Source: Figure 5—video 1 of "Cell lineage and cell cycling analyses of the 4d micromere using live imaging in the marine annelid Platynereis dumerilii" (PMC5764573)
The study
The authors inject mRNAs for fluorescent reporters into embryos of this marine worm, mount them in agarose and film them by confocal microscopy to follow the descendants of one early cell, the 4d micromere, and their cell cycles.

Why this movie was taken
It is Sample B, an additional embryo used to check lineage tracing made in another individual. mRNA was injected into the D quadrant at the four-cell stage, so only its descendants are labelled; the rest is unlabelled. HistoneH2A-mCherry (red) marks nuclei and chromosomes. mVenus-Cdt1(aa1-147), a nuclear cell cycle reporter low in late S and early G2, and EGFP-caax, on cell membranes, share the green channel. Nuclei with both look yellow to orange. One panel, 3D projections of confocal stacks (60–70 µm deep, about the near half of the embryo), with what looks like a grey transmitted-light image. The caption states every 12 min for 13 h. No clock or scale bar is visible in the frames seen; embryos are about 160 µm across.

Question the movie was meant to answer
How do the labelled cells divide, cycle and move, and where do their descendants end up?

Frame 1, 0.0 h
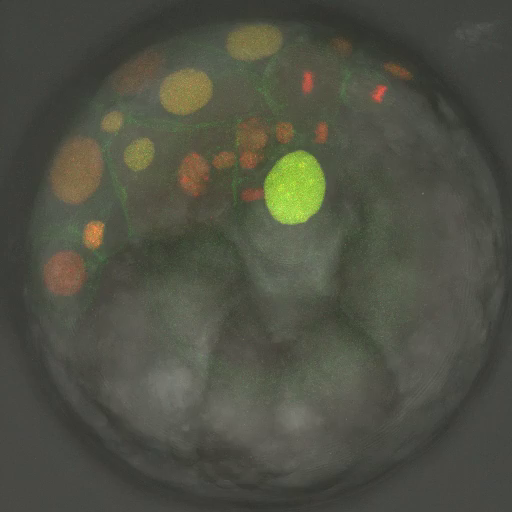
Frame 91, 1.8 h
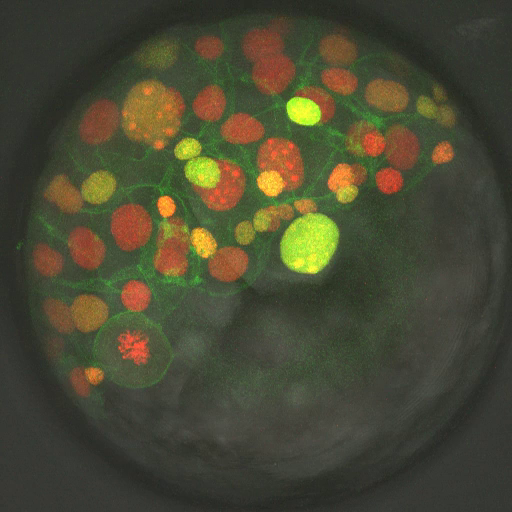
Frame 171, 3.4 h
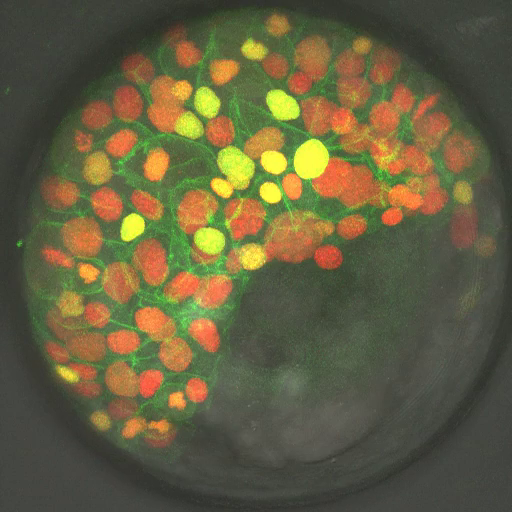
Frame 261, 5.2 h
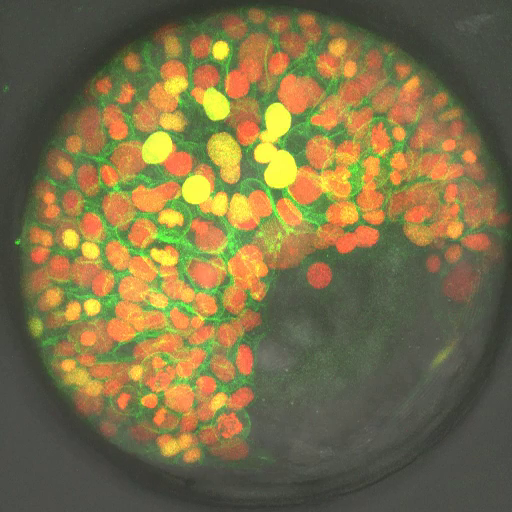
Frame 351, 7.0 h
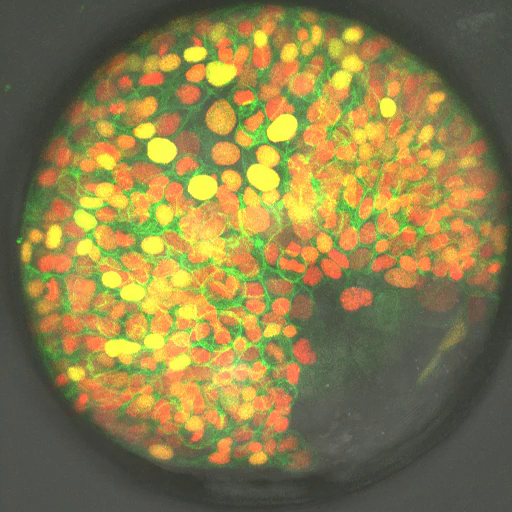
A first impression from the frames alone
One traceable nucleus loads Cdt1 just before it divides, so high Cdt1 in this embryo can mean G2. The frames show a nucleus in a nearly fixed place that is Cdt1-poor at 1.5 and 1.8 h, intermediate at 2.2 h and almost saturated at 2.6 h. At 3.0 h two rounded cells with condensed chromosomes and diffuse reporter lie in its place. The climb comes within one interphase and right before mitosis. Macromere 4D does the same on a longer scale: it is Cdt1-rich from 0 h and breaks down at about 2.0 h. Reporters of this type are often read as 'high means G1'. Inference: cells cycling with little or no G1 rebuild the reporter in G2, so the persistent bright nuclei could include G2-held cells. This would weaken a G1 reading of them.

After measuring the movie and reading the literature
Worm cell-cycle marker also rises before division
In this worm embryo a fluorescent cell-cycle marker rises inside some dividing cells just before they split, strongly in a few and weakly in most, which the authors had already reported and plotted, so it does not overturn their reading of the germ cells as arrested.

Two limits come first. No S-phase marker exists in these files, so G2 is inferred throughout. And the strong climb is not typical: in 6 of 6 other mitoses with a readable predecessor, the nucleus was still reporter-poor in the last image before division (ratio 0.23-0.39), with only a slight rise in the 4 that could be followed over two images. That sample under-detects reporter-rich mitoses.

The reported cell is real. A nucleus at the yolk border goes from 0.18 to 1.33 in green:red ratio over 48 minutes while red changes little. In the next image two touching rounded cells, each with a condensed plate and reporter in the cytoplasm, replace it: one division in anaphase or telophase. A second nucleus in this embryo climbs from 0.43 to 1.48 and divides. One in Sample C does so too, although a daughter there stays bright for one image before turning red. So three strong climbers, all chosen for brightness. Macromere 4D is bright until mitosis in 3 of 3 samples, but no climb is seen because it starts bright.

The median green of all nuclei is flat over these frames, against a gain change; the upper tail does rise. The best explanation is a PIP-degron reporter, destroyed in S phase and rebuilt afterwards, as in other animals and cells. Why a few cells load far more than most is untested.

The source paper reports the core result: accumulation shortly before mitosis, probably in late G2, and a reporter not specific to G1. Figure 1 draws it; Figure 7 and its supplements plot it, including for Sample B. The premise that high means G1 is not how the authors define the reporter.

The extension to persistent bright nuclei is fair as a caution and weak as a challenge. The climbers divided within one image of their peak; persistent nuclei do not divide for hours. Germ cells and troch cells take up no EdU in windows after birth. In Sample B the germ cells are dim beside brighter neighbours, so the brightest nuclei are not the ones whose arrest matters most. Other bright nuclei remain undecided.

What is left as new is small: 4D's long bright interval before mitosis, about two hours here, might be an extended G2. It needs an S-phase marker. The observation is confirmed and already in print.

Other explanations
1) A bright nucleus moved away and two unrelated cells divided (under 3%). Against: facing plates on one axis, bright nucleus gone, diffuse reporter in both cells. 2) Depth, focus or overlap (under 3%). Against: background-subtracted green rises about tenfold (18 to 182, frames 91-131) while red rises about 1.4-fold (100 to 137), same outline in both channels. 3) Rising translation or gain (about 3% as sole cause). Against: flat median and low daughters; for: rising upper tail. 4) Long G1 with S phase squeezed into the last 12 min (about 3%): a shorter dip would be missed. 5) Persistent bright nuclei are G2-held: disfavoured by EdU for pPGCs and troch cells, undecided for the rest.

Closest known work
Nearest: PMC5764573 (source, opened): same reporter, same late-G2 rise stated and plotted, including Sample B; left as new is only which cells are shown and that the rise is very unequal among cells. PMC11564245 (opened, passages): PIP-FUCCI Cdt1 fragment lost at G1/S, re-expressed at S/G2, other species. PMC9641140 (opened, passages): C. elegans PIP-box CDT-1 reporter accumulates slowly from G2. PMC3348064 (opened, passages): pPGC EdU timing, no live reporter. PMC6805352, PMC4974748: listed in a search, not opened.

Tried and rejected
Automatic tracking of bright nuclei broke when nuclei moved fast or crowded, so no fraction that divide is given. A mitosis detector gave 117 candidates, mostly textured interphase nuclei; only the first 40 were inspected and 6 mitoses had readable predecessors. Sample C intensities saturate. A very short S phase just after pPGC birth followed by G2 arrest was considered: unlikely from EdU, not formally excluded. Searches found no Platynereis PGC G2 arrest or 4D cell-cycle paper.

